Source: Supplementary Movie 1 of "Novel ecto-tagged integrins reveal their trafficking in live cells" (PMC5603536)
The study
The authors insert tags into an extracellular loop of human β1 integrin, put the tagged integrins into mouse fibroblasts that lack their own β1 integrin, and use them to study integrin traffic to and from the cell surface in live cells.

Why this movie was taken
It belongs to the live imaging of exocytosis. A β1 integrin knockout fibroblast re-expressing ecto-pH4 β1 (pHluorin in the extracellular part, 4-amino-acid linkers) sits on fibronectin-coated glass. pHluorin is dim at acidic pH, as inside secretory vesicles, and bright at neutral pH, as outside the cell. One greyscale panel, TIRF microscopy, so only signal close to the glass is seen. In the protocol, surface signal is photobleached for 2 s after 100 frames and imaging then continues; whether this file includes any pre-bleach frames is not stated. The printed clock runs from 0 to 187.12 s (about 3 min). The legend gives 100 ms per frame, the methods 6 frames per s. Brightness and contrast were adjusted and a slight blur applied. Scale bar 10 µm.

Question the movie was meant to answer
Can individual integrin exocytosis events be seen at the lower surface of a live cell, and if so, what do they look like, when and where?

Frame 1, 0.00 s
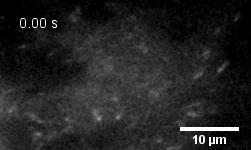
The lower membrane of this fibroblast is where it grips fibronectin, and β1 integrin, paired with an α subunit such as α5, is the molecule that does the gripping. Integrins link matrix outside to talin and actin inside, and clusters of them build elongated adhesions. From work in many cells, integrins are continually endocytosed and returned in recycling vesicles, joined by new molecules from the Golgi, so the surface supply depends on exocytosis. Here the pHluorin sits on the extracellular part, which faces the vesicle lumen during transport: it stays dim while the lumen is acidic and should brighten abruptly when a fusion pore opens to neutral medium. The experiment asks whether single deliveries can be caught that way.

At the start, β1 already at the surface probably supplies most of the signal. A faint, diffuse haze over the cell body fits integrin spread through the membrane, while short, roughly parallel streaks a few micrometres long toward one side look like adhesions aligned with actin tension. Compact spots near the lower margin could be small adhesions, membrane clusters or weakly acidic vesicles; one frame cannot identify a fusion. The low signal would suit a recently bleached surface, but this frame alone cannot establish that.

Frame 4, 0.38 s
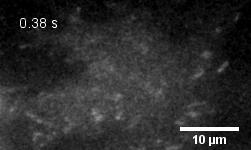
No delivery can be identified in this first 0.38 s. The streaks on one side keep their places and orientation, as expected if β1 there is held in adhesions by fibronectin outside and talin and actin inside. The compact spots near the lower margin persist but look broader and less peaked. Vesicles or small membrane clusters shifting by a fraction of a micrometre could do this, but so could noise, and none shows the sudden brightening and outward spread expected when a fusion pore opens and its integrins diffuse away.

The β1 spread through the membrane does not measurably change. The cell body looks brighter, but the areas outside the cell brighten by the same amount, so this is a shift of the whole image rather than added or recovered integrin. That is also what diffusion predicts: at the lateral mobility typical of integrins (around 0.1 µm²/s in other cells), molecules would move under half a micrometre in this time.

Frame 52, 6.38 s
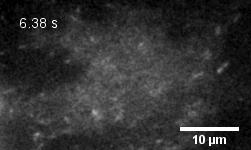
Over these 6 s, β1 in the adhesions stays anchored, and no delivery to the surface stands out. The parallel streaks toward one side keep their position and orientation, with only flicker in brightness.

The double cluster near the lower margin changes most: its inner end becomes a compact peak that still holds at 6.38 s, while its outer part weakens. The change is gradual and uneven, and no halo spreads from it. Freely diffusing integrins (about 0.1 µm²/s) would spread well over 1 µm in 6 s, so this β1 is probably confined, in a small adhesion, a clathrin-coated patch, or a vesicle not acidic enough to quench pHluorin. A vesicle moving closer to the glass could also sharpen the peak.

The diffuse β1 of the central body is rising: measured against the areas outside the cell, it gains roughly 15% in this interval. A rise under the whole body, without visible flashes, fits recovery after bleaching, by pHluorin leaving a reversible dark state, by integrins arriving through the membrane, or by many deliveries too small to resolve. Closer contact with the glass is another possibility.

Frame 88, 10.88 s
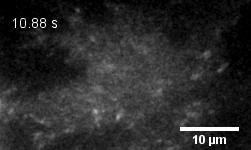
The lower membrane still shows no clear delivery over these 4.5 s; most of its concentrated β1 stays in fixed sites whose brightness fluctuates. The streaks facing the outer side persist, although the outermost is dimmer by 10.88 s. That fits integrin held between fibronectin and the cytoskeleton, with flicker, bleaching or slight changes in membrane height altering its signal.

The best candidate is a second spot beside the persistent cluster near the lower margin. Already present at 6.38 s, it wavers, then becomes compact and bright at 10.88 s, with no halo yet. An opening fusion pore could brighten it, but so could clustering or a weakly acidic vesicle nearing the glass; what follows should help. A faint spot bordering the dark area fades by about 8.6 s without visible spread, so dispersal, bleaching and retreat from the glass all remain possible.

The diffuse membrane pool keeps rising relative to the areas outside the cell, by a few per cent in this interval, while the outermost adhesion dims. Opposite changes argue against a simple change in overall brightness and suggest that mobile and anchored β1 are behaving differently.

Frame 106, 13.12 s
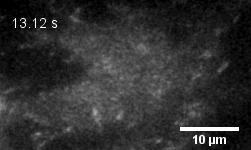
The second spot near the lower margin now looks less like a delivery: over these 2.2 s it dims unevenly but stays compact, with no surrounding halo. Its β1 is probably held in a small adhesion or membrane patch, like that of its neighbour, although a vesicle that stays closed near the glass is still possible.

On the border of the dark area, a faint site sharpens into a compact spot at 11.62 s, is broader and dimmer by 12.00 s, and has largely merged with the membrane haze by 13.12 s. That order resembles a pore opening and integrins diffusing away, but the change is no larger than the flicker seen all over this membrane, so it cannot be counted as a delivery. A vesicle or membrane fold briefly approaching the glass, or noise, would look the same.

The outermost adhesion streak is clear again, so its earlier dimming was not complete loss of β1 from that site.

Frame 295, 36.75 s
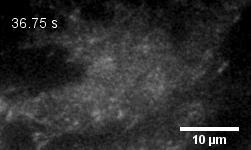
The fibroblast keeps replenishing the diffuse β1 of its central body over these 24 s without any delivery that stands out, and by about 35 to 40 s that pool is close to levelling off. The rise is quicker under the central body than toward the outer edge, which argues against inflow from the cell edge as its main source; pHluorin leaving a dark state, small unresolved deliveries or closer contact with the glass remain possible.

The two spots beside the lower margin blur and weaken by about 25 to 31 s, then are both visible again, dimmer, near their original positions by 36.75 s. That return favours β1 held in small adhesions or membrane patches over two one-off fusions. Near the outer side, the outermost adhesion streak persists, while the one inward of it is clear at 21 to 25 s and then fades, perhaps by adhesion remodelling, bleaching or slight lifting.

Beside the tip of the dark area, a patch about 4 to 5 µm wide has stood out since about 16 s and is brightest near 24 s. A single fusion is an unlikely source, since the patch brightens over many seconds with no compact flash before it. Closer membrane-glass contact or a local β1-rich pool is more likely.

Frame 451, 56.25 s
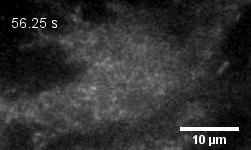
The fibroblast delivers β1 to its lower membrane, and the first delivery is unmistakable. In the outer part of the body, where nothing stands out at 38.62 s, a compact spot appears at 39.00 s and by 39.38 s is far brighter than the membrane around it. It then widens as it dims, from a Gaussian radius of about 0.25 µm to nearly 0.8 µm at 40.12 s, while the total added signal holds steady to about 40.5 s. A pore opening within 0.4 s would neutralise the lumen and light up pHluorin, and β1 would then diffuse out at roughly 0.25 µm²/s. A closed vesicle leaving the glass would lose total signal instead. The patch has merged into the membrane pool by about 43 to 45 s.

A second, smaller delivery probably follows near the lower margin, about 0.9 µm from the second spot. A new peak appears at 40.12 s, is brightest at 40.50 s, and widens to a radius of about 0.6 µm by 41.25 s. Fusion beside a small adhesion or cluster fits, though a carrier flattening against the glass is not excluded. The two older spots weaken toward 56.25 s, when a new compact spot below the dark area's tip cannot yet be judged. The outermost adhesion keeps its β1 throughout.

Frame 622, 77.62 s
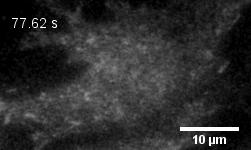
The fibroblast makes one small probable delivery and several weaker ones in these 21 s. Just below the dark area's tip, a spot absent at 55.88 s is compact at 56.25 s, has a radius near 0.6 µm at 56.62 s and about 1 µm at 57.00 s, and then merges with the haze. Its total signal does not fall as it widens, as expected for β1 diffusing from a fusion site. Its peak is less than half that of the 39.00 s delivery, so flicker in this membrane leaves some doubt.

Near the lower margin, a compact spot appears at 72.75 s and stays compact for almost a second before dimming and widening to about 0.6 µm radius by 74.25 s. A pore that releases its integrins slowly could do this, but spots resharpen close by at 74.62 s, so a carrier or cluster at the glass is as likely. In the upper part of the body, above the dark area, a patch brightens and broadens from 67.50 to about 70 s in membrane that had held clusters before.

The ring-like patch in the outer body at 59.62 s is no stronger than ordinary flicker. By 77.62 s, β1 also forms short streaks near the lower margin, perhaps small adhesions or elongated carriers. The outermost adhesion persists.

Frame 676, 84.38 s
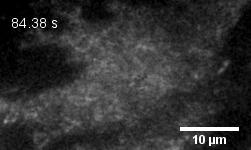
The fibroblast makes a well-resolved delivery in the upper middle of its body, more than 10 µm from the persistent adhesion streak. Nothing stands out there at 78.75 s; a spot begins at 79.50 s and by 79.88 s is compact, roughly 1 µm across, and brighter than the surrounding membrane. By 80.25 s its peak is down to less than half and it is about twice as wide; by 82.12 s it is about 2 µm across, and by 84.38 s only an uneven remnant is left. This fits a pore opening within about 0.4 s, the lumen neutralising so that pHluorin brightens, then β1 diffusing into the membrane. The total added signal holds from 79.88 to 82.12 s, whereas a closed vesicle leaving the glass would dim without this widening. The flash is about half as bright as that at 39.00 s, so this vesicle probably carried less β1.

A second delivery probably follows on the upper border of the dark area. A small spot at 81.38 s peaks at 81.75 s, widens from a radius of about 0.26 to 0.7 µm by 82.50 s, and is lost by about 83 s.

Near the lower margin, a streak sharpens at 79.88 s and breaks into spots by 81.00 s, favouring mobile carriers or fluctuating contact over stable adhesions.

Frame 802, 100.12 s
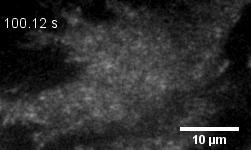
The delivery in the upper middle of the body now finishes dispersing. Its remnant still holds a small bright core at 87.00 s, is only a faint broad patch by 89.62 s, and is hard to separate from the membrane haze after that. So the added β1 takes about 8 to 10 s to dilute. The brighter delivery at 39.00 s was gone in roughly half that time, so some molecules here may be held at the site; bleaching or uptake may also contribute.

No second event of this quality appears. A compact spot in the outer half of the body at 87.00 s loses its peak by 89.62 s, but signal concentrates there again by 100.12 s. Repeated delivery at one site is possible, though a fluctuating cluster or membrane contact is simpler. In the lower lobe, a spot stays compact for about a second at 95.62 s without widening, as expected of a carrier or cluster rather than a fusion. A new spot below the dark area at 100.12 s cannot yet be judged.

Thin streaks inward of the outermost adhesion are distinct at 89.62 to 92.25 s, then blur. Such recovery argues against bleaching alone for that area's earlier fading. The outermost adhesion persists, and across the dark gap beyond it a structure appears from about 88 s, perhaps a neighbouring cell's edge reaching the glass.

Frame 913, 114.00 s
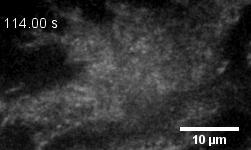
The fibroblast makes no clear new delivery in these 14 s, and its adhesions remain the steadiest β1 sites. In the upper middle of the body, a short bright streak about 1 to 2 µm long at 102.38 s is only a weak, blurred patch by 104.62 s. Fusion followed by diffusion could look like this, but so could an elongated carrier passing near the glass. Around the same place, several small spots form a patch about 3 µm wide at 114.00 s. Repeated delivery to this region is possible, though clustering or closer membrane contact is as likely; what follows should help.

The spot below the dark area at 100.12 s is no longer distinct by 102.38 s, with no resolved spreading, so it does not qualify as fusion.

The outermost adhesion is narrow again at 104.62 s and compact and bright at 114.00 s, so its earlier dimming and broadening were not lasting disassembly. Thin streaks flanking the dark area also sharpen by 114.00 s, probably as β1 in small adhesions or membrane folds comes closer to the glass.

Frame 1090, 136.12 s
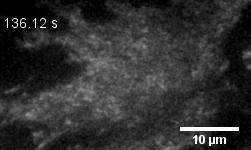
The fibroblast gives one possible delivery in these 22 s. In the upper middle of the body, a compact spot brightens at 115.12 to 115.50 s about 1.5 µm to the outer side of the 79.88 s site, widens by 116.25 s and merges with the haze. The order fits a small fusion, but clusters were already present in this area. There, the group of spots seen at 114.00 s narrows to one at 117.75 s, fades at 121.50 s, then forms a round patch at 124.88 s that is about 2 µm wide and faintly ring-like at 128.62 s, and weak again by 132.38 s. About 4 s separates its stages, far slower than the clear deliveries, and recurrence favours a fluctuating β1 cluster or membrane contact.

In the lower lobe, a compact spot at 136.12 s has stood near there since about 124 s, and another near the lower margin brightens from about 122 s and stays compact. Neither disperses, so their β1 is probably clustered, in small adhesions or coated patches.

The outermost adhesion remains in place. Across the dark gap beyond it, the structure brightens mainly between 117 and 129 s and reaches farther in by about 132 s, perhaps a neighbouring cell's edge pressing closer to the glass.

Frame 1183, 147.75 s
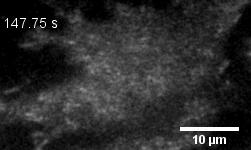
The fibroblast makes no clear delivery over these 12 s, and its longer-lived β1 sites again dominate. The best candidate lies just below the dark area, on the upper edge of the lower lobe: a faint site at 142.12 s becomes a compact spot at 144.00 s, is broader and softer by 145.88 s, and is a dim patch by 147.75 s. That order fits a pore opening followed by diffusion, but the site was faintly bright beforehand and the spread is small, so a cluster or vesicle briefly nearing the glass is as likely.

Ring-like outlines 2 to 3 µm wide appear together below the dark area's tip at 142.12 s and are lost by 144.00 s. Their simultaneous appearance suggests fluctuating membrane contact or focus, so a ring alone is poor evidence for fusion.

The lower lobe's compact spot recurs through 145.88 s, supporting clustered β1, then becomes diffuse. The outermost adhesion sharpens again at 144.00 s, while the structure across the gap weakens, so its earlier growth was not sustained.

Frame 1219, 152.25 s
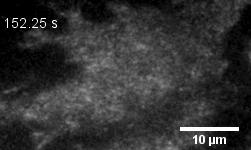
The fibroblast makes no clear delivery in these 4.5 s. The clearest event stayed visible for several seconds, so another that bright would probably have been noticed here; smaller or faster-dispersing fusions could still be hidden by the membrane's flicker.

The candidate on the upper edge of the lower lobe now looks less like fusion. Instead of continuing to dilute, signal there gathers into a streak about 2 µm long at 148.50 s that remains recognisable to about 150.00 s before blending into the haze. Diffusing integrins would not regroup this way, so clustered β1, a membrane fold or an elongated carrier near the glass is more likely.

Beside the dark area's tip, patches and streaks change shape within a second without a flash and outward spread, again favouring fluctuating contact. The lower lobe's spot recurs at 151.50 s, and the outermost adhesion stays in place but ends dimmer. A patch in the upper middle of the body at 152.25 s cannot yet be judged.

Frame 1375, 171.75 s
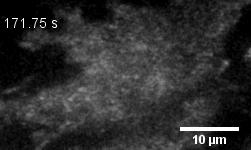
The fibroblast produces no convincing delivery in these 19.5 s. In the central body, toward the lower side, a compact spot under 1 µm wide outshines its surroundings at 162.00 s, but it never widens and the patch as a whole gains no signal. A short streak lies about 2 µm closer to the dark area at 165.38 s, and a row of small spots is near there at 171.75 s. A carrier moving near the glass or fluctuating β1 clusters explain this better than fusion.

A cleaner candidate lies in the dim outer band of the body, inward of the outermost adhesion. Where nothing stood out before, a small spot appears at 165.00 s, is brightest at 165.38 to 165.75 s, broadens slightly at 166.12 s and is lost by about 166.9 s. A small fusion is possible, but the spread is too slight to rule out a weakly acidic vesicle visiting the glass.

The upper-middle patch left unjudged at 152.25 s recurs through most of the interval, sharpening at 165.38 s and broadening by 171.75 s. One delivery should keep diluting, so clustered β1 or recurring close contact is likelier.

The outermost adhesion dims to about 165 s and then sharpens again, so its β1 remains anchored. Across the gap, the neighbouring structure brightens again. Spots and short streaks in the lower lobe at 171.75 s cannot yet be judged.

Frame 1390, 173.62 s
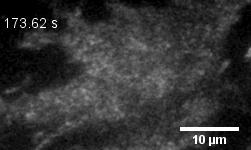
The fibroblast makes no clear delivery in these 1.9 s. The spots and short streaks left unjudged in the lower lobe have lost their pattern within about 0.4 to 0.8 s, with no halo around them. Integrins diffusing at 0.1 µm²/s would move only about half a micrometre in that time, too little to erase streaks 1 to 2 µm long, so noise or small changes in membrane-glass distance explain this better than fusion and dispersal. A streak at the dark area's tip, distinct at 172.88 s and lost by 173.25 s, fits the same reading.

The nearest to a candidate is in the outer part of the lower lobe, where a compact peak at 172.88 s is a broader patch by 173.62 s. That site was already bright at 171.75 s, so its β1 is more likely clustered than newly delivered.

The outermost adhesion loses its bright tip by 172.12 s, then is a narrow streak again at 173.62 s in the same place, so that tip was flicker rather than added β1.

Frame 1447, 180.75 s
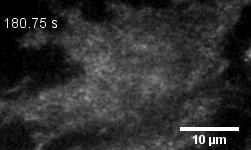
The fibroblast makes no clear delivery over these 7 s; its β1 keeps fluctuating around sites already known. In the upper middle of the body, the recurring patch resolves into two small spots less than 1 µm apart at 180.75 s. Signal has been present there throughout, so clustered β1 or repeated close contact remains likelier than fusion, and no spread can yet be seen.

On the upper edge of the lower lobe, a short streak and nearby spots stand out at 179.62 s but have lost that pattern by 180.75 s without a widening halo. A carrier passing near the glass or fluctuating contact explains this as well as a small fusion would. A faint spot in the dim band at the lower margin at 180.75 s cannot yet be judged.

The outermost adhesion is sharp at 174.75 s, fainter from 177.38 s and broad at the end, as it has been before, so lasting disassembly is not shown. The dark area's border barely moves, so these changes occur without visible local protrusion or retraction.

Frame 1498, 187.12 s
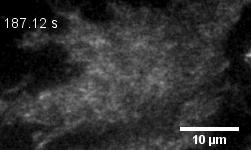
The fibroblast ends the movie with one more possible delivery, at a place used before. A compact spot brightens at 181.12 to 181.50 s within about 0.2 µm of the 39.00 s site, then becomes diffuse by 182.25 s. Its peak is less than a third of that earlier flash and signal there stays uneven, so a second fusion at one site is only a possibility. About 2 µm away, a spot at 181.88 s becomes a group about 3 µm wide by 183.00 s and gathers again at 184.88 s, favouring clustered β1 or changing membrane contact. The upper-middle pair merges, dims and sharpens again at 184.12 and 186.00 s, so it is not one dispersing delivery.

The faint lower-margin spot is lost by 181.88 s without a halo. A thin streak about 7 to 8 µm long runs along that margin throughout, changing in contrast rather than length; it is probably a membrane fold or edge near the glass. The outermost adhesion is sharp through 186.00 s, then fainter.

Overall, single deliveries are visible but few: the flash at 39.00 s is the clearest, with those at 40.12, 79.88 and 81.38 s also showing abrupt brightening, spread and dilution. So few events cannot establish where exocytosis is favoured.

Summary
Β1 integrin links fibronectin outside the cell to talin and actin inside, and its surface supply depends on vesicle delivery as well as endocytosis. Here pHluorin should brighten when a fusion pore exposes it to neutral medium.

At 0 to 13 s, β1 stands out in short adhesion streaks toward the outer side and in spots near the lower margin, over a faint membrane pool. The outermost adhesion keeps its place throughout but loses contrast. The lower-margin spots fade gradually and are hard to pick out after about 80 s.

The diffuse pool under the central body rises by about 40% relative to the areas outside the cell, mostly in the first 40 s, then stays level; the outer edge of the cell brightens more slowly. This fits recovery after bleaching, although closer membrane contact could contribute.

The clearest delivery begins at 39.00 s in the outer part of the body: a compact spot peaks at 39.38 s, spreads to nearly 0.8 µm Gaussian radius by 40.12 s, and has merged into the pool by 43 to 45 s. Similar, weaker sequences begin at 40.12 s near the lower margin, 79.50 s in the upper middle of the body, and 81.38 s on the upper border of the dark area. A small one at 56.25 s, below the dark area's tip, is probable. Events at 67.50, 72.75, 115.12, 165.00 and 181.12 s remain ambiguous.

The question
Yes: individual exocytosis events can be seen. At 39.00 s nothing precedes the spot at 38.62 s, it brightens within about 0.4 s, and then it widens while its total added signal stays steady for about a second before dispersing. That is what β1 diffusing out of a fused vesicle, at roughly 0.25 µm²/s, should do; a closed vesicle leaving the glass would dim without conserving signal. The 79.50 s event shows the same order with a flash about half as bright. So a delivery looks like an abrupt diffraction-sized flash, outward spread within a second or two, and dilution over some 4 to 10 s.

About four or five convincing events occur in three minutes, two of them in pairs a second or two apart. Those at 39.00 and 79.50 s are more than 10 µm from the outermost adhesion, while that at 40.12 s is about 0.9 µm from a spot that may be a small adhesion. In U2OS cells, pHluorin-tagged α5 integrin newly made in the secretory pathway was delivered closer to focal adhesions than chance [PMC12671483]; too few events, and no separate adhesion marker, prevent that test here. Membrane flicker hides weaker fusions, so the number is a minimum. Fusion itself is inferred, without an independent vesicle marker.

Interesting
1. The diffuse β1 pool recovers with a half-time near 10 s under the central body while several adhesion streaks lose contrast. Recovery that is faster in the centre than at the outer edge is hard to explain by inflow from the edge, so dark-state recovery of pHluorin or many small deliveries are worth testing; four or five visible fusions look too few and too local. I am sure of the change, less of its cause. Local bleaching with a membrane dye as control, with and without blocking exocytosis, and pHluorin in fixed cells, would separate these.

2. Signal recurs at a few sites. The possible delivery at 181.12 s lies within about 0.2 µm of the 39.00 s fusion, and the upper middle of the body brightens repeatedly. These could be preferred fusion sites, clathrin-coated patches or β1 clusters; confidence is low. Two-colour TIRF with clathrin and Rab11 or exocyst markers, plus brief acid washes to quench surface pHluorin, would help.

3. Delivered β1 does not always disperse equally. The 39.00 s patch is gone in about 4 to 6 s, whereas the weaker upper-middle one leaves a remnant for 8 to 10 s. Some integrins may be caught by fibronectin, talin or a coated patch where they arrive, though local flicker could mimic this. Tracking single delivered β1 molecules, with and without fibronectin or talin binding, could show it.

